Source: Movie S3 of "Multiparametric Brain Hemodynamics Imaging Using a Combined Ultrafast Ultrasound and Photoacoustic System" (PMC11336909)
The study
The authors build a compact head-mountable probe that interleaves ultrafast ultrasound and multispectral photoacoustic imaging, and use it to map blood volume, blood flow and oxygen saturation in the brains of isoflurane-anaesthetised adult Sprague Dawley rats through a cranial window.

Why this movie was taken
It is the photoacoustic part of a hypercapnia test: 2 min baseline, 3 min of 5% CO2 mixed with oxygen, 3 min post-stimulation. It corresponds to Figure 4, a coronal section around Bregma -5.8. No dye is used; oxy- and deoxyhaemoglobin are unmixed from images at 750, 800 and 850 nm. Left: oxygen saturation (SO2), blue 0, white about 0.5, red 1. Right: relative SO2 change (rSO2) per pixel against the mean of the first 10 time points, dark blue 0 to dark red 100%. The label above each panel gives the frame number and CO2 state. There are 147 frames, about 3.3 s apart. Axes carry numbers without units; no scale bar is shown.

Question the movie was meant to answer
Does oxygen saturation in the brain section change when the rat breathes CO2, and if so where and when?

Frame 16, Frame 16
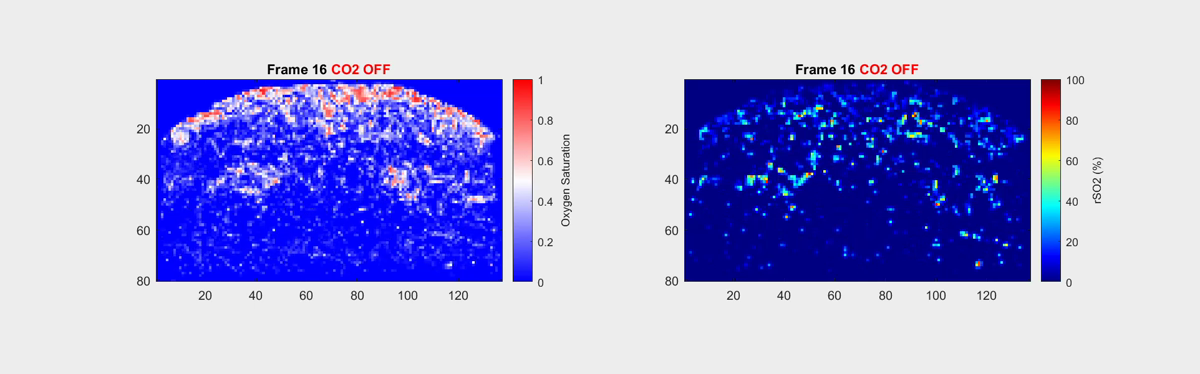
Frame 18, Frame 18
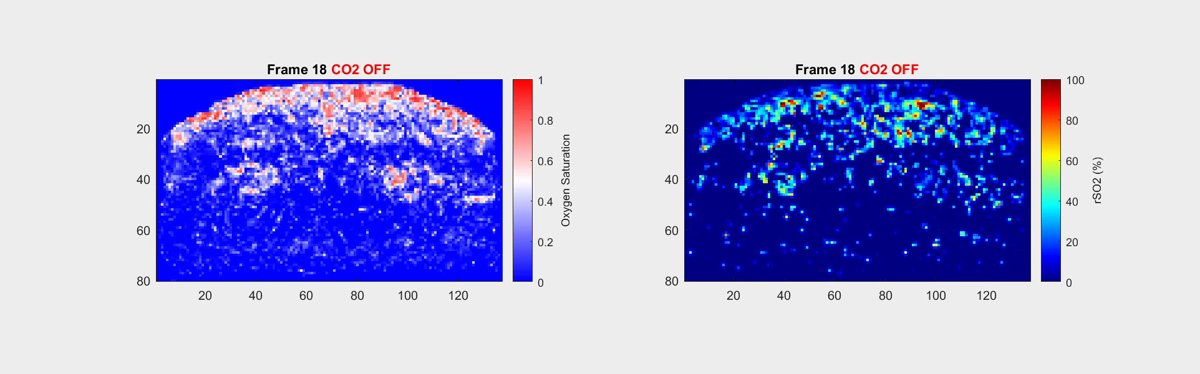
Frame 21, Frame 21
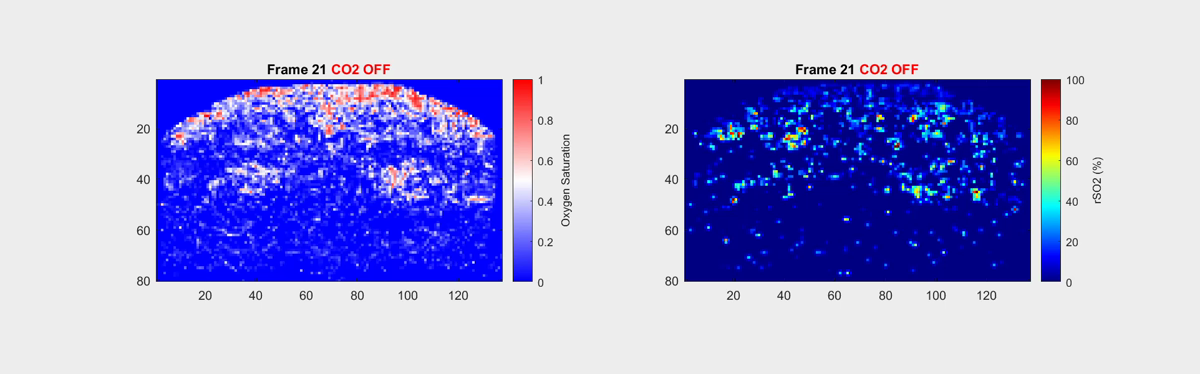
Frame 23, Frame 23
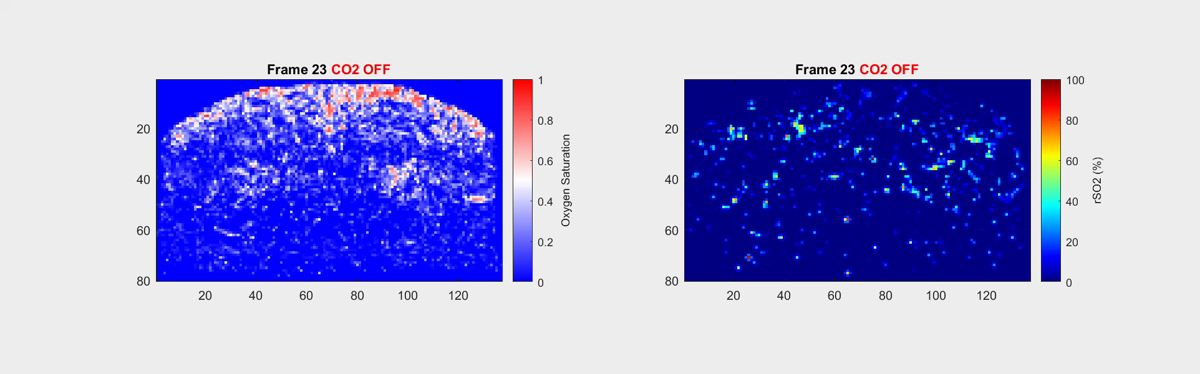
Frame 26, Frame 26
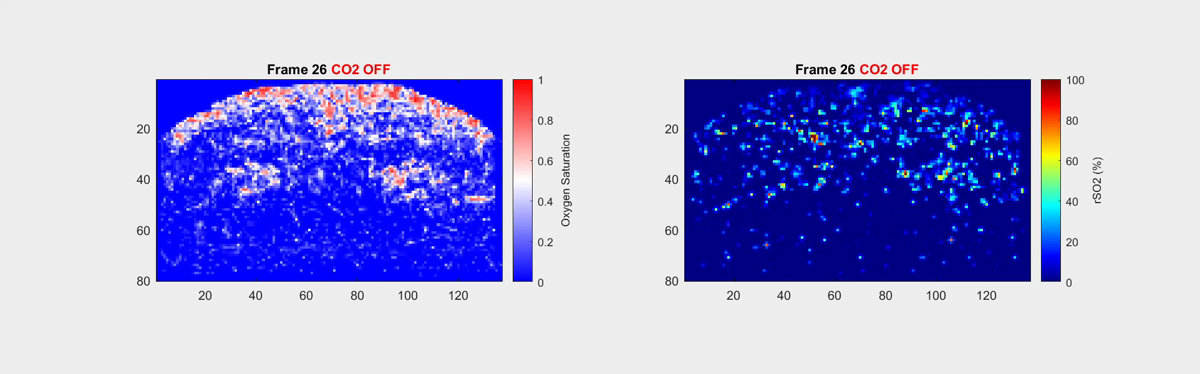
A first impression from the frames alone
Slow oxygen swings shared across the section continue before, during and after CO2 without blood volume or flow partners. The frames show SO2 and rSO2 rising and falling together in cortex and both deep zones with CO2 off (peaks near 18 and 26, and late ones near 117, 134 and 147) and on (55, 67, 80). The notes report no matching swings in the companion volume and flow movies. A flow-driven oxygen wave would normally move volume or flow too. A saturation swing without them could mean cyclic arterial oxygen (breathing, airway or gas mixing), cyclic oxygen use such as slow changes in isoflurane depth, or wavelength-dependent laser drift. The first two would be real physiology that ultrasound cannot see. The weak ventral signal moving in step favours a shared cause.

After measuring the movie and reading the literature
Slow brain-oxygen waves: largely smoothed frame-to-frame jitter
In one recording of one rat, the slow oxygen waves shared across the brain section come largely from fast jitter that an undescribed three-frame running average stretched into waves, although a weak rhythm of about 40 seconds may remain and the rise during CO2 survives.

The tests that would settle the cause cannot be run: there is no laser-energy log, static phantom series, breathing trace or single-wavelength image, and this is one oxygen movie from one rat. Pure random jitter also fails in part, as set out below.

The shared movement is real in the pixels. Surface, cortex, midline and both deep zones rise and fall together before, during and after CO2 (r 0.82-0.97), and the dark ventral field follows at 0.61.

The slowness is largely made by processing. Pixel noise shows that each frame is a running mean of three. Undoing it leaves a signal that steps by about 0.08 in saturation between frames 3.3 s apart, with no short-lag memory above white noise in 7 of 7 regions: six lie within the null and the right edge is negative. The inversion recovers simulated slow waves, and two random halves of the pixels agree at r=0.974. White jitter with the same mean gives 12-19 peaks; the movie has 12.

Three results go against pure jitter. The three-frame signature is weaker than white jitter predicts in 6 of 7 regions. Over 12 lags white noise is rejected in 2 of 7 regions, surface and cortex. A spectral peak sits near 0.0225 Hz (p=0.02). A 40 s component with about 10-20% of the unsmoothed cortical variance fits, perhaps 20-40% of what is visible after smoothing. It could be an oxygen rhythm, aliased breathing or laser drift.

The source of the jitter is inferred. Shared steps this fast are unlikely for tissue oxygen in a rat breathing isoflurane in oxygen. Unequal energy between wavelengths would produce them, and Methods describe no per-pulse correction, but simulation needs about 8-10% error per averaged wavelength, which is large. Motion between wavelengths or a mis-sorted pulse may contribute.

The claim of no volume partner is weak, because that movie is smoothed over about seven frames. Flow shows no match overall (r about 0.1), and a marginal one with CO2 on (r=0.42, p=0.07) that vanishes with CO2 off.

The paper plots these swings in Figure 4 g7 and h7 without comment that I found. Figures S9-S11 could not be opened. The CO2 rise survives at 0.128 +/- 0.018. Single oxygen peaks in this movie should not be read as events without the unsmoothed data. The first reader's instrumental option is favoured, as fast jitter more than slow drift; its physiological options remain possible only for the small remainder.

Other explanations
1) Motion between wavelengths from breathing or pulsation, aliased by 3.3 s sampling: about 20% as main source of the jitter. For: wavelengths are 100 ms apart; aliasing could also give the 40 s line. Against: each estimate averages about 1.5 s. Untested, no motion trace. It would also make the waves an artefact.
2) A true whole-section oxygen rhythm as the main cause of the swings: about 10%, covering cyclic arterial oxygen (about 5%), a volume or flow wave (about 3%) and cyclic oxygen use or isoflurane depth (about 2%). For: a component near 12 frames in cortex and surface; breathing drives arterial and cortical oxygen in awake mice (PMC6893036); loose flow match with CO2 on (r=0.42, p=0.07). Against: no short-lag memory; the rat breathes isoflurane in medical oxygen, where arterial saturation should be near its ceiling (established knowledge); shared steps of 0.08 per 3.3 s are fast for tissue (inference); flow correlation is negative with CO2 off. The missing volume match is not evidence: a 7-frame mean passes about half the amplitude of an 11-13-frame cycle (calculation).
3) Slow laser drift between wavelengths, as first proposed: about 5%. It should leave memory after smoothing is undone; it does not, apart from the weak 12-frame component, which it could supply.
4) Wavelength frame loss or mis-sorting, or per-frame normalisation: about 10%. Methods mention potential frame loss and a normalisation of SO2. Untested.
5) Decoder or display fault: unlikely (split-half r=0.974; same red traces in Figure 4).

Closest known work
Nearest opened, the source PMC11336909: plots the same swings in Figure 4 g7/h7. Left as new: the 3-frame smoothing and the lack of short-lag memory beneath it, a technical point about this movie, not biology.
PMC7846772 (passages opened): wavelength-dependent fluence and motion between wavelengths corrupt spectroscopic photoacoustic measurements; same error class, not a time series turned into waves.
PMC8282088 (passages opened): oxygen in awake mouse cortex has a 1/f-like spectrum at 0.01-1 Hz; here the unsmoothed spectral slope is 0.29, inside the white-noise range -0.50 to 0.43. Species, state and sensor differ.
PMC6893036 (passages opened): breathing drives arterial and cortical oxygen in awake mice; supports an oxygen rhythm in principle.
PMC12715225 (not opened, listing): vasomotion near 0.1 Hz in anaesthetised rats, faster than these waves. PMC9775698 (not opened, listing): motion artefact in photoacoustic oxygen estimates.
A search for the Slutsky effect gave nothing relevant; the name is general knowledge.

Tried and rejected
Calling the unsmoothed signal purely white: rejected on re-check, since lag-3 and lag-6 difference correlations and the 12-lag test disagree. Swing size against mean SO2 as a test of laser error against real oxygen: rejected, neither simulation fits. Absence of CBV swings as evidence: rejected, 7-frame smoothing. Flow partner seen by eye at frames 57, 67 and 80: not significant, absent with CO2 off. Ventral field as an internal phantom: rejected, may be clutter from above (inference). Dismissing every named peak as a single-frame accident: rejected, 5 of 10 have all three averaged frames above trend, though each peak was picked for being high.

